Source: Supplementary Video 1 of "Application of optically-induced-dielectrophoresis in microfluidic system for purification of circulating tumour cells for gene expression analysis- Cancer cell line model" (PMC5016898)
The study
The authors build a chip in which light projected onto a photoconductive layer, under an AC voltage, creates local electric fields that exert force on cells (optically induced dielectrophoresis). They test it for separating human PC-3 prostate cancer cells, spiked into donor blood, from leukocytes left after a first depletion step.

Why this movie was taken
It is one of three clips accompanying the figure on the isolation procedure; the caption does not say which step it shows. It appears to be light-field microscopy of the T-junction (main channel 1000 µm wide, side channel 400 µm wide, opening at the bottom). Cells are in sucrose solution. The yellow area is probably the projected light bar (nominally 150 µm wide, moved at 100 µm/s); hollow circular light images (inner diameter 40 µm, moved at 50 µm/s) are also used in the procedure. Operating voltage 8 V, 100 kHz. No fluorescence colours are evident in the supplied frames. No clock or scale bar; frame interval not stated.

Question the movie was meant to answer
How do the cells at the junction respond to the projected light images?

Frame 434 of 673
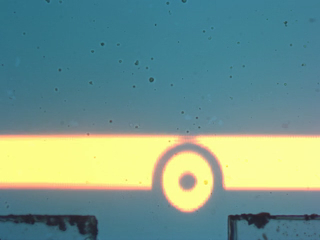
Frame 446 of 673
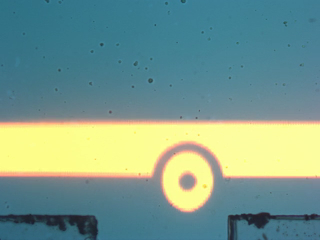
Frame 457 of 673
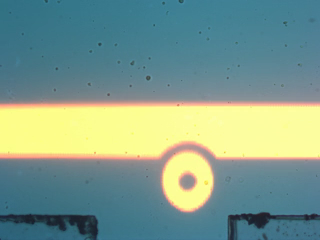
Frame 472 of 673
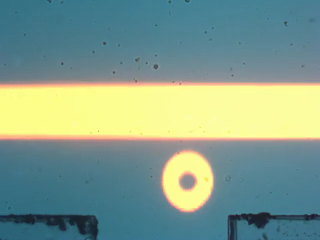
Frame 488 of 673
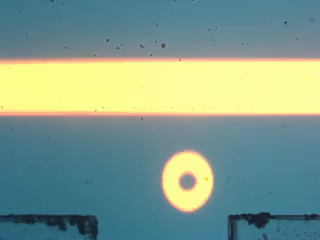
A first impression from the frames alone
Retreating bodies can switch abruptly to capture. Seen: a dark CD45-positive leukocyte retreats with the front, lags, then moves about 24 µm into the light (499-504). A faintly CD45-stained body that had kept about 30-35 µm ahead for a long run is taken in within a few frames (521-525). Inference: there may be two states set by height, outward-moving fluid higher up and a region near the floor where inflow or edge attraction wins. Sinking or being pulled down would flip a body from pushed to captured. This would explain why CD45 status does not predict direction, and suggests that settling time before the sweep sets collection efficiency.

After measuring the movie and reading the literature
Pushed cells can suddenly be pulled in
As a bright bar sweeps a channel, four bodies were seen to back away from it and then be drawn into it once its edge came within about 6 to 15 micrometres, and sideways drift measured beforehand suggests that bodies which back away lie higher above the floor than those simply collected.

What cannot be said comes first: height was not measured directly, viability was not stained, and fluid flow was not seen. Why a body switches is therefore untested.

What is seen: four bodies back away from the light bar and are then followed into it (A, B, q3, q6). A covers only 18% of the bar's distance, so it is overtaken rather than travelling 'with the front', then goes about 30 um inward by frame 503. B rides a median 33 um ahead, stalls, and goes 34 um inward between 521 and 523. At the last frame before capture the edge is 1.8-4.9 px (6-15 um) away in 4 of 4.

Bar speed fits 1 of 4: A falls in the fast phase, but q3 and q6 switch in the slow phase, and B, P2, L and R keep pace in the fast one.

The height idea gave a testable part. The fluid sloshes sideways, and bodies near the floor should slosh less. I first saw this in a few chosen bodies, then repeated it on every trackable body at least 45 px ahead at frame 431, using only frames with the bar over 100 um away. In 17 bodies besides L, slosh predicts retreat (Spearman 0.72, p 0.001) and contrast does not. After correcting one proven track swap, 11 of 11 retreaters lie at 0.79-1.02 and 6 of 6 others at 0.37-0.75. The margin is thin, it is one movie, the proxy is uncalibrated, and the edge rider R (slow but pushed) contradicts a simple rule. Viability could determine both height and response.

Does a body sink before it flips? Not shown. Slosh drops near the bar in A and q6, but not in q3; in B it drops early and recovers before capture. A never-retreating body, q1, drops too. The two bodies that stay ahead barely change. A simple distance threshold also fits all four switches.

Pairing deserves mention: A is two bodies merged by 381, about 120 frames before capture, and B flips just after meeting a slower body. Simulation predicts attraction between opposite responders. Yet the doublet P2 stays pushed.

Video 4 gives no clear repeat, one possible. Figs 2, 4, 5 and S2 and the text report separate push and pull classes but no reversal and no height. Next: calibrated height, a viability stain and varied settling time.

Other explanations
1. Live pulled, dead pushed (the paper's account, Fig. 4 and text): may set both class and height; explains push and pull but not a reversal by itself. As the root of the two classes about 0.4; untested, no viability stain.
2. Pairing: a pushed body docks on a pulled one and both are taken. For: A is a merged pair; B stalls and switches just after meeting C; opposite-response particles attract across a field in simulation (PMC6190311). Against: P2 is a doublet that stays pushed; A stays merged for about 120 frames before capture; q6 shows no merger (nearest body 7 px, the passing R); q3 only has a small neighbour. 1 of 4 switches (B) fits in time. About 0.5 for B, 0.15 in general.
3. Bar outruns the bodies: A is overtaken in the fast phase, but q3 and q6 switch at 0.94 px/frame, the slow phase, and B, P2, L, R move at 1.8-2.0 px/frame in the fast phase. Fits 1 of 4; about 0.1 in general. A plain distance threshold, in which any slow retreater is captured once the edge is within 2-5 px, fits 4 of 4 and needs no descent (about 0.35 for the switch itself).
4. Artefact (tracking, duplicate frames, compression): under 0.05 for the jumps, which are 5-11 px and visible by eye; the second spot at A in 501 may be a ghost.
5. Voltage change: not recorded; neighbours do not switch together; low.

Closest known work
PMC5016898 (source, opened): same two classes, pushed and pulled, under one bar. Left as new: the same body changing class, and the link with sideways drift. PMC6190311 (opened at passages): simulated attraction between positive- and negative-DEP particles in a plane across the field; same idea as pairing, but no light edge, no capture. PMC6266761 (opened at passages): same group, attraction by light and repulsion by dark rings; no reversal in the passages read. PMC10145136 (search result only, not opened) lists a title on snap-to-surface forces and bifurcation points in DEP trajectories, so abrupt capture is probably a known kind of behaviour. Only five searches of open papers, so absence elsewhere is weak.

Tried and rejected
Bar speed as the single trigger (fits 1 of 4). Pairing as the single trigger (in time, fits 1 of 4; P2 is a counter-example). Descent as a general trigger (clear in A and q6 only; absent in q3, wrong timing in B). Image contrast as the cause of the slope difference (no correlation). An automatic common-shift estimate failed after frame 495 and was replaced by tracking L. Tracks swapped for q5 at 485 and for the body at x118, y44 at 491-495. Integrated darkness of A did not rise on merging, so it does not confirm stacking. A's smaller partner could not be tracked separately.

